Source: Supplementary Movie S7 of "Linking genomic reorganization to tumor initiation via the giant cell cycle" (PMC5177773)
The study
The authors treat human ovarian cancer cell lines with paclitaxel, a drug that disables the mitotic spindle, and follow the surviving polyploid giant cancer cells (PGCCs) for up to 31 days by live imaging, flow cytometry, confocal microscopy and karyotyping.

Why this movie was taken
It is one of a series tracking the fate of single PGCCs. Hey ovarian cancer cells were given 500 nM paclitaxel overnight (16–18 h) and returned to regular medium; this recording began on day 19. Histone H2B fused to a red fluorescent protein (mCherry; called RFP in the supplement) marks chromosomes and nuclei; α-tubulin-EGFP (green) marks microtubules, including any spindle. It is a single two-colour panel, centred on a multinucleated PGCC. Wide-field time-lapse, one frame every 10 min, about 33 h in total by the supplement; no clock is printed, and the file contains repeated frames. Scale bar 50 µm.

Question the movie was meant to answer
What happens over time to the nuclei, the microtubules and the cell body of a multinucleated PGCC after paclitaxel?

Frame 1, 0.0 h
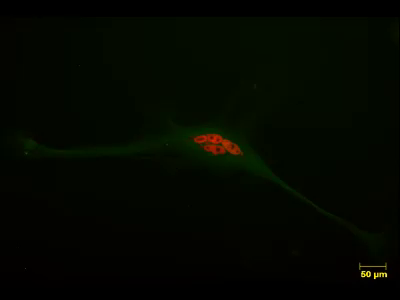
This Hey ovarian cancer cell is a multinucleated giant in interphase, nineteen days after paclitaxel. In a normal division, microtubules build a bipolar spindle, separate the chromosomes into two sets, and cytokinesis then divides the cell. Paclitaxel over-stabilises microtubules, so the spindle fails; in other studies, cells that survive often slip out of mitosis undivided, and nuclear envelopes re-form around scattered chromosome groups. That probably produced this cell, although endoreplication or fusion could have contributed.

H2B-mCherry shows about four large nuclei, packed together in the cell body, with a few small chromatin bits at the cluster's ends that may be micronuclei. Each nucleus has a smooth outline and dark holes, most likely nucleoli, which exclude histone, so the chromatin is decondensed and the cell is not in mitosis. α-Tubulin-EGFP fills the body and runs out along two long processes without any spindle focus. The processes end in broader tips, probably adhesive, and stretch the cell to roughly 700 µm, so microtubules now support a spread, elongated shape.

The recording tests what this cell does next: whether its nuclei stay in interphase, enter another mitosis, fuse or fragment, and whether the cell body divides, buds off smaller cells, or dies.

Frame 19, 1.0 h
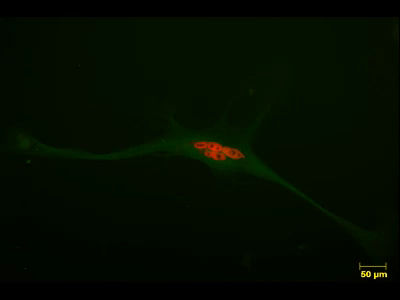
The giant cell stays in interphase and remodels its cell body. Several side arms, barely detectable at the start, stand out from one flank by about 0.3 h and persist. The α-tubulin in them shows that microtubules reach in, while the cell edge between them curves inward. That pattern suggests arms held by adhesions with contractile cortex pulling in the edge between them, probably actomyosin, which is unlabelled here. Some of the arms' visibility may come from changing focus or exposure, since faint traces were already present.

The body narrows, the longer process bends where it was nearly straight, and the nuclear cluster shifts about 10 µm away from the arms. The two main processes remain extended, so this looks like a redistribution of tension rather than the rounding that precedes mitosis.

The nuclei move together, keeping smooth outlines and nucleolar holes, with no chromosome condensation or spindle. The lower nucleus now looks more clearly two-lobed, but tilting or overlap could explain that as well as a change in shape.

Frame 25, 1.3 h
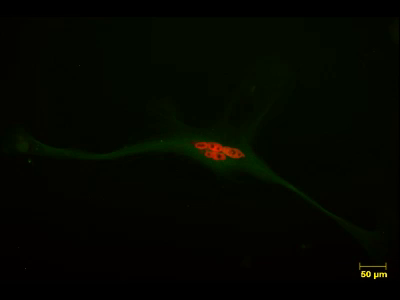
The giant cell stays in interphase, and the only likely change is at its edge. The side arm nearest the longer process had a narrow, sharply defined neck at 1.0 h. At 1.3 h α-tubulin shows a broader, fainter fan there. The arm may be spreading into a thin lamella, as actin-driven protrusion does in other adherent cells, with few microtubules in it. Actin is unlabelled, though, and this rests on a single image, so a slight focus shift could also blur the arm. The thin middle arm nearly disappears, but the whole tubulin image, background included, dims at the same time, so this is not evidence of retraction or microtubule loss.

The nuclei hold their positions, smooth outlines and nucleolar holes, and both main processes keep their anchorage. The roughly 10 µm nuclear shift seen earlier has therefore paused, suggesting that the forces on the nuclear cluster are close to balanced for now.

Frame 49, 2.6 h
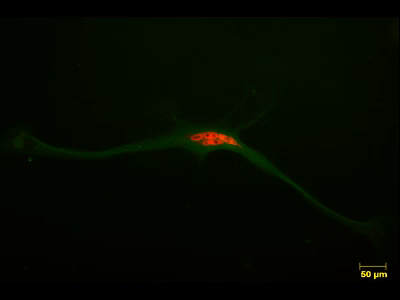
The giant cell pulls in the flank opposite its side arms, probably because adhesions there released and cortical tension drew the edge inward. After holding nearly steady until 2.2 h, that edge bows inward at 2.4 h and forms a deep arc by 2.6 h. The arc runs from a small spur beneath the nuclei, likely a remaining attachment, to the shorter process. Actomyosin contraction is a plausible driver, though it is unlabelled.

The nuclei move roughly 20-25 µm toward the side arms, mostly after 2.2 h, reversing their earlier shift. H2B shows the cluster flattening and the nucleus nearest the shorter process tapering toward it, so they are probably squeezed by the narrowing body. Their nucleolar holes persist, and α-tubulin still runs along both processes with no spindle, so this remains interphase remodelling. The shorter process now curves while the longer one straightens.

The arm I read as possibly spreading into a lamella looks narrow again, which favours a focus effect.

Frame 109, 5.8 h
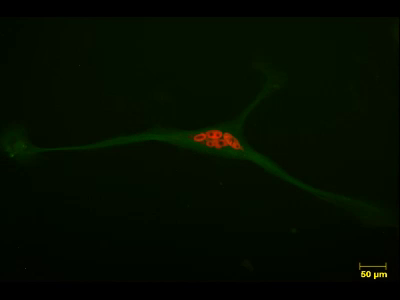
The giant cell turns from a two-ended shape into a three-armed one, still in interphase. By 3.1 h the spur beneath the nuclei is gone, consistent with a released attachment, and the arc beside it flattens. By 3.7 h the arms near the shorter process resolve into one taut, α-tubulin-containing arm with a fan-shaped tip, which later thickens at its base. The arm near the longer process pulls the body into a peak, then shrinks from about 4.7 h and is gone by 5.8 h. Losing that side anchor probably lets tension straighten the longer process. Its thin stretch moves outward to a thread behind the swollen tip, suggesting cytoplasm is drawn toward the body while the tip holds. The shorter process's end spreads wider, probably as a protrusion.

At 3.7 h the nuclei are strung out with a gap, then regroup as the body widens, so the squeezing was reversible. Nucleolar holes persist and no spindle forms. Better-separated outlines suggest five or six nuclei or lobes, so my earlier four was probably an undercount rather than new fragmentation.

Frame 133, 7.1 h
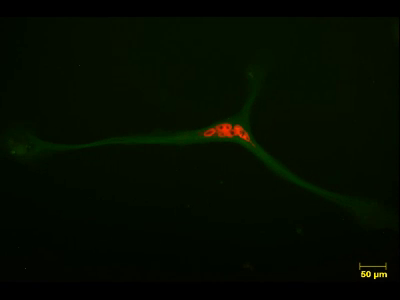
The giant cell contracts its body around the nuclei while keeping its three arms, still in interphase. From about 6.1 h the flank opposite the third arm draws in, going from a bulge to a concave edge by 6.8 h. Cortical tension from actomyosin (unlabelled) probably drives this, as in the earlier inward bowing. Some cytoplasm may be pushed into the longer process, whose body end becomes a more even, α-tubulin-filled band. Near its swollen tip the thread thickens, moving the thinnest stretch back toward the body, so the earlier inward draw there was not lasting.

The third arm swings toward the longer process and its fan narrows, consistent with the outer part of its tip detaching while the inner part holds.

The nuclei shift roughly 25 µm toward that arm and crowd together until some overlap. The nucleus nearest the shorter process draws out its already pointed tip into an H2B-positive tail, which by 6.8 to 7.1 h ends in a small bulb on a thinner neck. Squeezing may be extruding chromatin as a nuclear bud, or pulling on a micronucleus that already lay against the tip. Other nucleolar holes persist and no spindle forms, so this happens outside mitosis.

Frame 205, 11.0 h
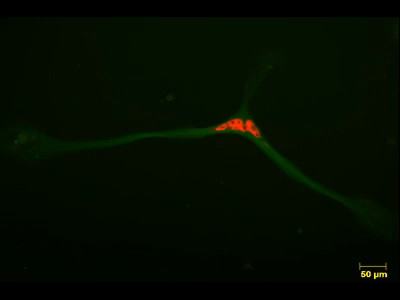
The giant cell relaxes its body, then contracts it again, while a small H2B-positive body pinches away from one nucleus, still in interphase. From about 8.4 to 9.7 h the body broadens and the nuclei settle into two loose rows, with at least five outlines and their nucleolar holes visible. By 10.4 h, and sharply by 11.0 h, the flank opposite the third arm draws in, pressing the nuclei into an overlapping arch. This repeat favours cycles of cortical tension, probably actomyosin, over steady collapse.

The nuclei end about 25 µm farther from the longer process and nearer the third arm. That arm reverses its earlier swing and its tip reaches outward, while its α-tubulin signal becomes fainter, perhaps because the arm spreads thinner. The longer process fills near its swollen tip but narrows near the body, consistent with cytoplasm redistributing along it.

The H2B-positive bulb stays joined to the nucleus nearest the shorter process by a faint neck until about 10.0 h. The neck is lost by 10.4 h, and by 11.0 h the bulb lies about 20 µm away, inside that process. Chromatin has therefore either budded off the nucleus, as described in amitotic giant cells elsewhere (PMC11394378), or been freed as a micronucleus tethered there. No spindle forms.

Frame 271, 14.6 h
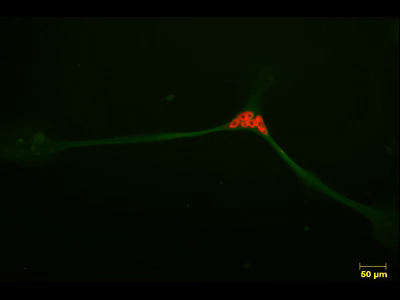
The giant cell shifts cytoplasm along its processes and gathers its nuclei into a compact group, still in interphase. By 12.8 to 13.4 h both long processes thin to threads beside their swollen tips while filling near the body. By 14.6 h this has reversed: they are thin next to the body and thicker farther out. Such a swing in both processes suggests that changing cortical tension pushes cytoplasm back and forth between body and processes, rather than one end steadily separating. The third arm stretches thin over the same hours, then shortens by roughly 20-30 µm and widens at its base, probably as its tip loses grip.

The nuclei ease out of their arch, so that squeezing was again reversible, and move about 20 µm toward the shorter process and third arm, mostly after 13.4 h. H2B now resolves six or seven outlines, better separated rather than clearly more numerous. The H2B-positive point drifts from about 20 to 45 µm from the nearest nucleus with no visible strand, which favours a micronucleus. No spindle forms.

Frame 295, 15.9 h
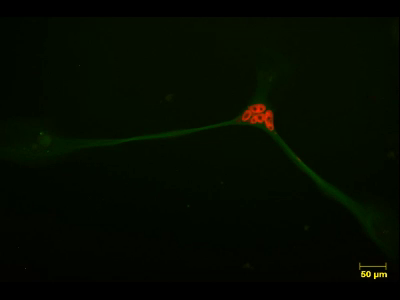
The giant cell keeps moving cytoplasm outward along both long processes, still in interphase. In the shorter process, the α-tubulin-filled swelling travels steadily away from the body, by roughly 50 µm, and merges toward the broad tip. The longer process thins next to the body while its outer part widens. Cortical tension squeezing the body is one possible driver, but transport along microtubules could also contribute.

The H2B-positive point moves outward too, by about 30 µm, ending some 70 µm from the nearest nucleus. It trails the swelling, so bulk flow probably carries it. With no visible strand, it looks increasingly like an independent micronucleus. A second, fainter point just beyond that nucleus may be another chromatin fragment.

The nuclei shift about 20 µm toward the third arm, whose tip holds while the arm shortens, suggesting that it pulls the body in. They become rounder and more spread out, consistent with eased compression. Six or seven outlines with nucleolar holes remain, and no spindle forms.

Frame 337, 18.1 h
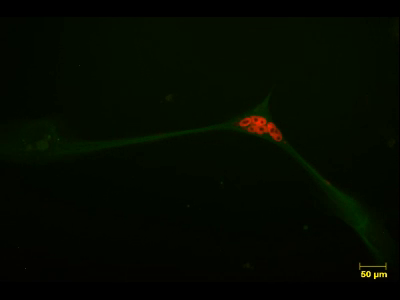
The giant cell loses its third anchor and springs back toward the line joining its two long processes, still in interphase. The arm's fan narrows over about two hours to a compact knob at 17.7 h. By 18.1 h its tip has recoiled roughly 50 µm, leaving a short spike on a broad base. Slow narrowing followed by fast recoil suggests adhesions failing under tension, with the last ones releasing together.

The nuclei move about 20 µm away from the arm, roughly half of it in that final step, which supports my suggestion that the arm was pulling the body. The two nuclei or lobes nearest the shorter process now align with it.

Cytoplasm keeps draining outward along the shorter process, which thins near the body and swells toward its tip. The H2B-positive point travels about 70 µm with it, now some 120 µm from the nearest nucleus, while the fainter point stays beside that nucleus. Independent movement strengthens the micronucleus reading for the distant point. Nucleolar holes persist and no spindle forms.

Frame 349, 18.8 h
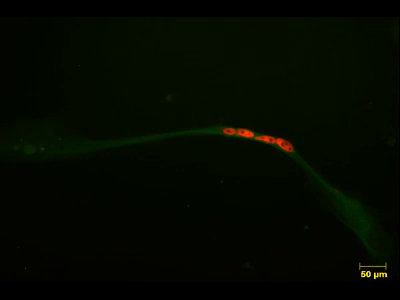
The giant cell finishes absorbing its failed third arm and becomes a narrow, two-ended cable, still in interphase. The arm is a small spike at 18.4 h and essentially gone by 18.8 h. With only two anchored ends, tension now acts mainly along the cell, and the body narrows to little more than the width of its nuclei. Cortical contraction, probably by actomyosin, would add to this. The cell still follows an arc, so it has not been pulled fully straight; slack or remaining adhesions could explain that.

The nuclei first crowd and overlap, then slide past one another into a near single file. H2B shows the cluster lengthening from about 85 to 140 µm, with both ends moving outward and one nucleus tapering toward the longer process. A narrow break of a few micrometres now divides the file into two groups. Continuous α-tubulin around them shows that they still share one cytoplasm, so this could be a temporary squeeze or the start of a partition. Nucleolar holes persist and no spindle forms.

The distant H2B-positive point moves about 20 µm outward, but the nearest nucleus follows, so their gap barely changes.

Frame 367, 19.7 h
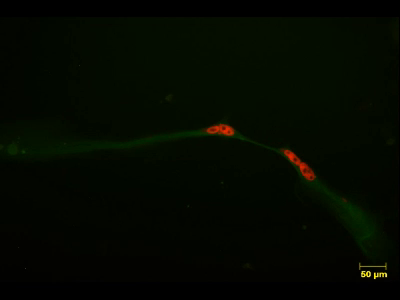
The giant cell is pulling its nuclei into two groups and stretching the cytoplasm between them into a thin bridge, still in interphase. At 18.8 h the groups nearly touch. The gap widens without a pause, to about 45 µm by 19.1 h, 85 µm by 19.4 h and 105 µm by 19.7 h. α-Tubulin spans it as a broad band at first and a thread from 19.4 h.

The group on the shorter-process side moves about 65 µm and the other about 35 µm. Granules in the longer process's end shift outward by a similar 30 µm, suggesting that its cytoplasm moves too. Traction at both ends probably thins the middle, as in the migration-driven cytofission of other cells, which needs no mitosis or midbody (PMC9730121), though contraction could help. The tapered nucleus rounds up, consistent with released squeezing.

H2B stays decondensed with nucleolar holes, and no spindle forms, so whole nuclei are being partitioned without mitosis. The bridge remains intact, however, and the nuclear gap at 3.7 h closed again, so the partition could still reverse.

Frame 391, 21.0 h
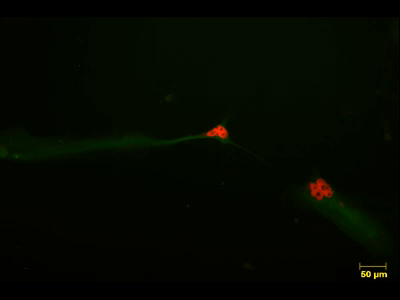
The giant cell appears to be splitting into two multinucleated halves without mitosis, still joined by a very thin bridge. The α-tubulin bridge is straight and continuous but faint at 20.1 h. By 21.0 h the thread curves and can be followed easily only part-way from the longer-process side, with a weak trace over the rest. The curve suggests lost tension, but the fading is better explained by thinning than by a demonstrated break.

The shorter-process group moves about 60 µm outward, mostly before 20.4 h, while the other barely moves, widening the gap to roughly 190 µm. Cytoplasm broadens around the moving nuclei, which change from a file into a rosette, consistent with relieved squeezing. The half on the longer process instead keeps its nuclei at its narrow rear, beside a small side spike.

Partition is unequal in number, with two or three nuclei or lobes on one side and four or five on the other, but the smaller group carries roughly 45% of the H2B signal, so chromatin is shared more evenly. The outlying H2B-positive point stays almost still as its neighbours approach within about 30 µm, so it goes with the larger group. Nucleolar holes persist and no spindle forms.

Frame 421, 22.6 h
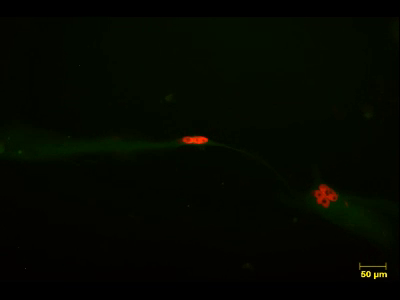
The two multinucleated halves keep pulling apart without mitosis but remain joined. The α-tubulin thread's far stretch roughly doubles in contrast after 21.0 h, and from 22.0 h it runs as a faint arc almost to the other half. A severed end under tension would be expected to recoil. A broken strand still stuck to the substrate is possible, and the bow means the bridge is not under simple straight tension.

The half on the longer process moves only about 15 µm until its side spike, still visible at 22.0 h, disappears by 22.3 h. Its nuclei then drop into line and slide outward, covering most of their roughly 50 µm shift by 22.6 h. That order suggests the spike was a last side anchor, whose release let traction from the far end draw the nuclei along and squeeze them into single file.

The larger group moves only about 15 µm, keeping its rosette and nearby H2B-positive point, while its outer end fans wider. The nuclear gap reaches about 235 µm. Nucleolar holes persist and no spindle forms.

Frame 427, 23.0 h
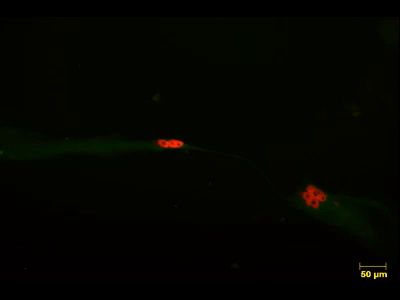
The half on the longer process keeps advancing while the larger half stays put, so the separation is now one-sided and still non-mitotic. Measured against fixed debris, because the field of view shifted, its nuclei slide about 25 µm outward and the rosette hardly moves, which widens the nuclear gap to roughly 255 µm. The nuclei remain in single file, with three outlines and their nucleolar holes distinguishable, consistent with continued traction through a narrow cytoplasm.

The α-tubulin thread shows where that pull acts. Its stretch behind the moving nuclei straightens, while the farther stretch keeps its earlier path, leaving a bend between them. The thread is therefore probably stuck to the substrate at the bend, which would shield the larger half from the pull. This anchoring also weakens my 22.6 h argument from missing recoil, since a severed but adherent strand would not spring back. The thread fades about 25 µm short of the larger half, but the tubulin image is dimmer overall, so continuity remains unresolved.

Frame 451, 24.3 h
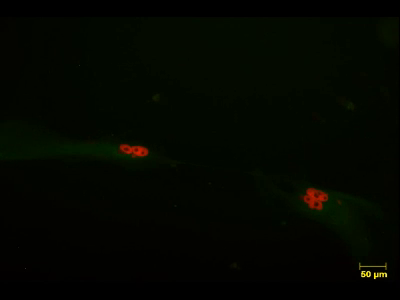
The half on the longer process pulls farther away without mitosis, while the larger half begins to spread back along the bridge. The smaller group of nuclei continues its outward slide without a pause, fastest by 23.3 h (about 30 µm in one image step), about 50 µm out by 23.6 h, then slowing to roughly 70 µm in all. The rosette hardly moves, so the nuclear gap reaches about 320 µm. Movement that builds up and then decays over more than an hour fits progressive failure of rear adhesions under traction better than one sudden snap. The nuclei then round up slightly as α-tubulin-filled cytoplasm widens around them, consistent with eased squeezing. A small H2B-positive body beside them is probably another micronucleus, previously hidden.

At 23.3 h the thread reaches the larger half, which supports a bridge still intact then. The bend later shifts about 30 µm toward that half, so the anchor I proposed there was not firm. A faint sheet from the larger half now reaches the bend, perhaps a protrusion guided by the strand. By 24.3 h the thread is fainter, but its middle stretch still stands out from background, so the halves probably remain joined. Nucleolar holes persist and no spindle forms.

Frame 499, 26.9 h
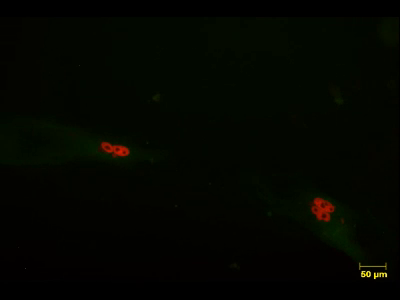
The two multinucleated halves now behave like separately migrating cells, both moving outward without mitosis, so the separation is no longer one-sided. The smaller group of nuclei drifts steadily outward by about 35 µm. A granule on its tail keeps pace, so this half's rear is retracting, while its α-tubulin-filled front fans wider, probably as a lamella supplying traction. The larger half stays put until about 25 h, then its rosette and micronucleus move roughly 25-35 µm together.

That half's forked outer end changes first: one prong fades as the other becomes a single tapered front, and the nuclei move toward it. This suggests competing protrusions resolving into one polarity axis. The faint sheet along the old bridge does not advance, so it now looks more like a trailing edge than the protrusion I suggested.

The nuclear gap reaches about 375 µm. The α-tubulin thread fades gradually, is just detectable at 24.9 h and is gone by 25.2 h, so the bridge has probably thinned and parted, although dim α-tubulin cannot prove it. Nucleolar holes persist in all the nuclei, and no spindle forms.

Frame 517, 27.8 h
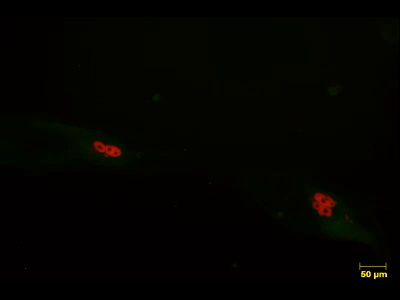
Both multinucleated halves are now drawing in their rears, where the bridge used to join them, which strengthens the view that they are separate migrating cells. In the smaller half, the tail granule moves steadily about 25-30 µm toward the nuclei, while the nuclei slide only about 15 µm outward. The rear is therefore catching up with the cell body, probably through contraction as adhesions release. In the larger half, a granule on the old-bridge side moves about 20 µm inward by 27.5 h and then stops, supporting the trailing-edge reading of its faint sheet.

The larger half reorients rather than advances: its α-tubulin-filled front swings away from its former line and the flank behind it turns concave by 27.5 h, so the single polarity axis I inferred is not fixed. Its rosette shifts less than 10 µm, so the nuclear gap grows only slightly, to roughly 390 µm.

The nuclei keep their grouping and nucleolar holes, with no spindle. Dimmer α-tubulin leaves a very thin bridge impossible to exclude.

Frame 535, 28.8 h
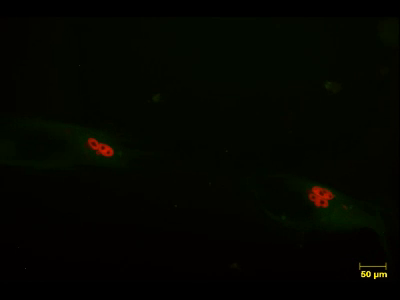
The two multinucleated halves now look like separate cells, each with its own rear, although a strand too thin to detect remains possible. α-Tubulin brightens across the image at 28.1 h, probably an exposure or focus change. It shows the smaller half's tail tapering out and a rounded rear margin on the larger half, with no thread across the roughly 150 µm between them.

The smaller half keeps migrating outward: its tail granule advances steadily by about 35 µm, ending near the nuclei, which move only about 12 µm. Rear retraction is therefore still outpacing the nuclei.

The larger half mainly reshapes sideways. Its concave flank draws in further, and the rosette and micronucleus shift together about 15 µm away from it, consistent with cortical contraction displacing the contents. Its rear granule moves about 10 µm, so retraction there is slower.

The nuclear gap barely changes. The grouping and nucleolar holes persist, with no spindle, so the separated nuclei remain in interphase.

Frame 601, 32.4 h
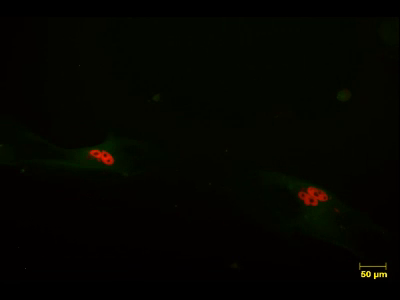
The two multinucleated cells stop moving apart and then begin to drift back, still in interphase. The smaller cell's nuclei edge outward about 15 µm until 31.2 h. One flank, an α-tubulin-lined arch around a dim, probably thin lamella, then collapses by about 32.0 h and is deeply concave by 32.4 h, ending in a peak beside the nuclei. The nuclei return about 20 µm and shift sideways. Lost front adhesion with cortical contraction is likely, and faint α-tubulin beyond the peak suggests new spreading toward the former bridge. I implied steady outward migration at 28.8 h, but that direction did not persist.

The larger cell's concave flank fills out and its bent front fades, so that indentation was reversible. Its rosette swings rather than drifts: about 20 µm toward the other cell by 30.4 h, some 15 µm outward again by 31.4 h as the flank fills, then about 10 µm back. The nuclear gap therefore stays near 390-400 µm until 31.4 h and falls to roughly 370 µm by 32.4 h.

No connecting thread reappears, so the reversals look like independent repolarisation, though an undetectable strand remains possible. Both nuclear groups keep their nucleolar holes, and neither forms a spindle, so the split has lasted without mitosis.

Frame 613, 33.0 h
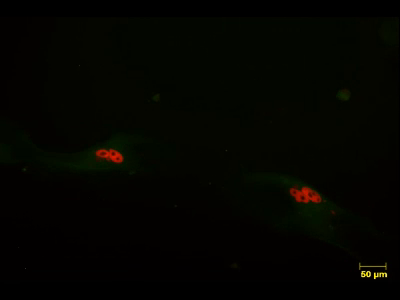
The two multinucleated cells now move back toward each other without mitosis, each probably repolarising toward the former bridge. Both nuclear groups slide about 15 µm inward, cutting the gap between them to roughly 335 µm. In the smaller cell, more than half of this occurs by 32.7 h, and a granule beside the nuclei advances with them, so the former rear seems to be leading. The concave flank lengthens as its peak softens, while faint α-tubulin spreads ahead, supporting the new protrusion suggested at 32.4 h.

The larger cell extends its α-tubulin-containing margin about 30 µm inward, and its rosette loosens toward a row. The micronucleus follows only about 7 µm, so it is not rigidly tied to the nuclei.

No thread is visible, though residual bridge tension cannot be excluded. The nuclei keep their nucleolar holes to the end. The movie therefore supports unequal partition of whole nuclei by traction and probable bridge rupture, without a spindle, but does not show whether the products proliferate or could fuse again.

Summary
This paclitaxel-surviving giant cell behaves as several interphase nuclei in a shared cytoplasm, shaped by adhesion, traction and probably actomyosin contraction (unlabelled). α-Tubulin-EGFP runs through the body and its processes without forming a spindle. Over the first 17 h the cell changes from two-ended to three-armed, repeatedly contracts and relaxes, and moves cytoplasm along its processes; H2B shows nuclei squeezed and then regrouping. Between about 7 and 10 h a small H2B-positive body pinches away from the tip of one nucleus and later travels down the shorter process. By 18.1 h the third arm fails and recoils, and by 18.8 h the nuclei lie in near single file, already in two groups. From 19.1 h the groups move apart as the cytoplasm between them thins to a thread. That bridge persists, thinning, to about 24.9 h; none is detectable from 25.2 h. The two multinucleated halves then retract their rears and migrate apart, reaching a nuclear gap of about 390-400 µm between 27.8 and 31.4 h. They then turn back, closing it to about 335 µm by 33.0 h.

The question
The movie answers this partly. It clearly shows whole nuclei being partitioned without mitosis: smooth outlines and nucleolar holes persist, and no chromosome condensation, rounding or spindle appears, whereas untreated Hey cells in a companion movie round up and condense for over an hour. The microtubules follow the elongating cell and thinning bridge. This resembles migration-driven interphase cytofission of other human cells (PMC9730121). The cell body divides unequally in nuclear number, two or three nuclei or lobes against four or five, but the smaller half carries roughly 45% of the H2B signal; overlap limits both estimates. The frames at 18.8, 19.7, 21.0 and 24.3 h show this best. Final separation is probable, not proven, because dim α-tubulin cannot exclude a fine membrane strand. The file holds only about 103 distinct images, one per 19 min if it spans 33 h; if they were really 10 min apart, everything ran about twice as fast. One cell cannot show how common this is, or whether the products proliferate.

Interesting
1. The split begins within about an hour of the third arm's recoil. Losing a side anchor may let opposed traction align and separate the nuclei. Confidence is low to moderate, since the order is seen once. Test by laser-cutting arms, micropatterned adhesion, traction-force imaging and myosin inhibition.

2. A small H2B-positive body separates from one nucleus through a thinning neck, travels up to about 125 µm from the nearest nucleus alongside a cytoplasmic swelling, and ends in the larger half. It may be a nuclear bud or a freed micronucleus, and is probably carried by flow; it stays small and faint to the end, so the movie does not show it becoming a daughter nucleus. Confidence in its detachment and movement is high, in its identity low to moderate. Test with lamin and nuclear-import markers, tracer particles and dynein inhibition.

3. Both halves reverse toward the former bridge near the end. This could be independent repolarisation, residual bridge tension or a step toward re-fusion. Confidence in the movement is high, in any cause low. Test with a membrane marker, photoactivated cytoplasmic dye to check continuity, and longer tracking.

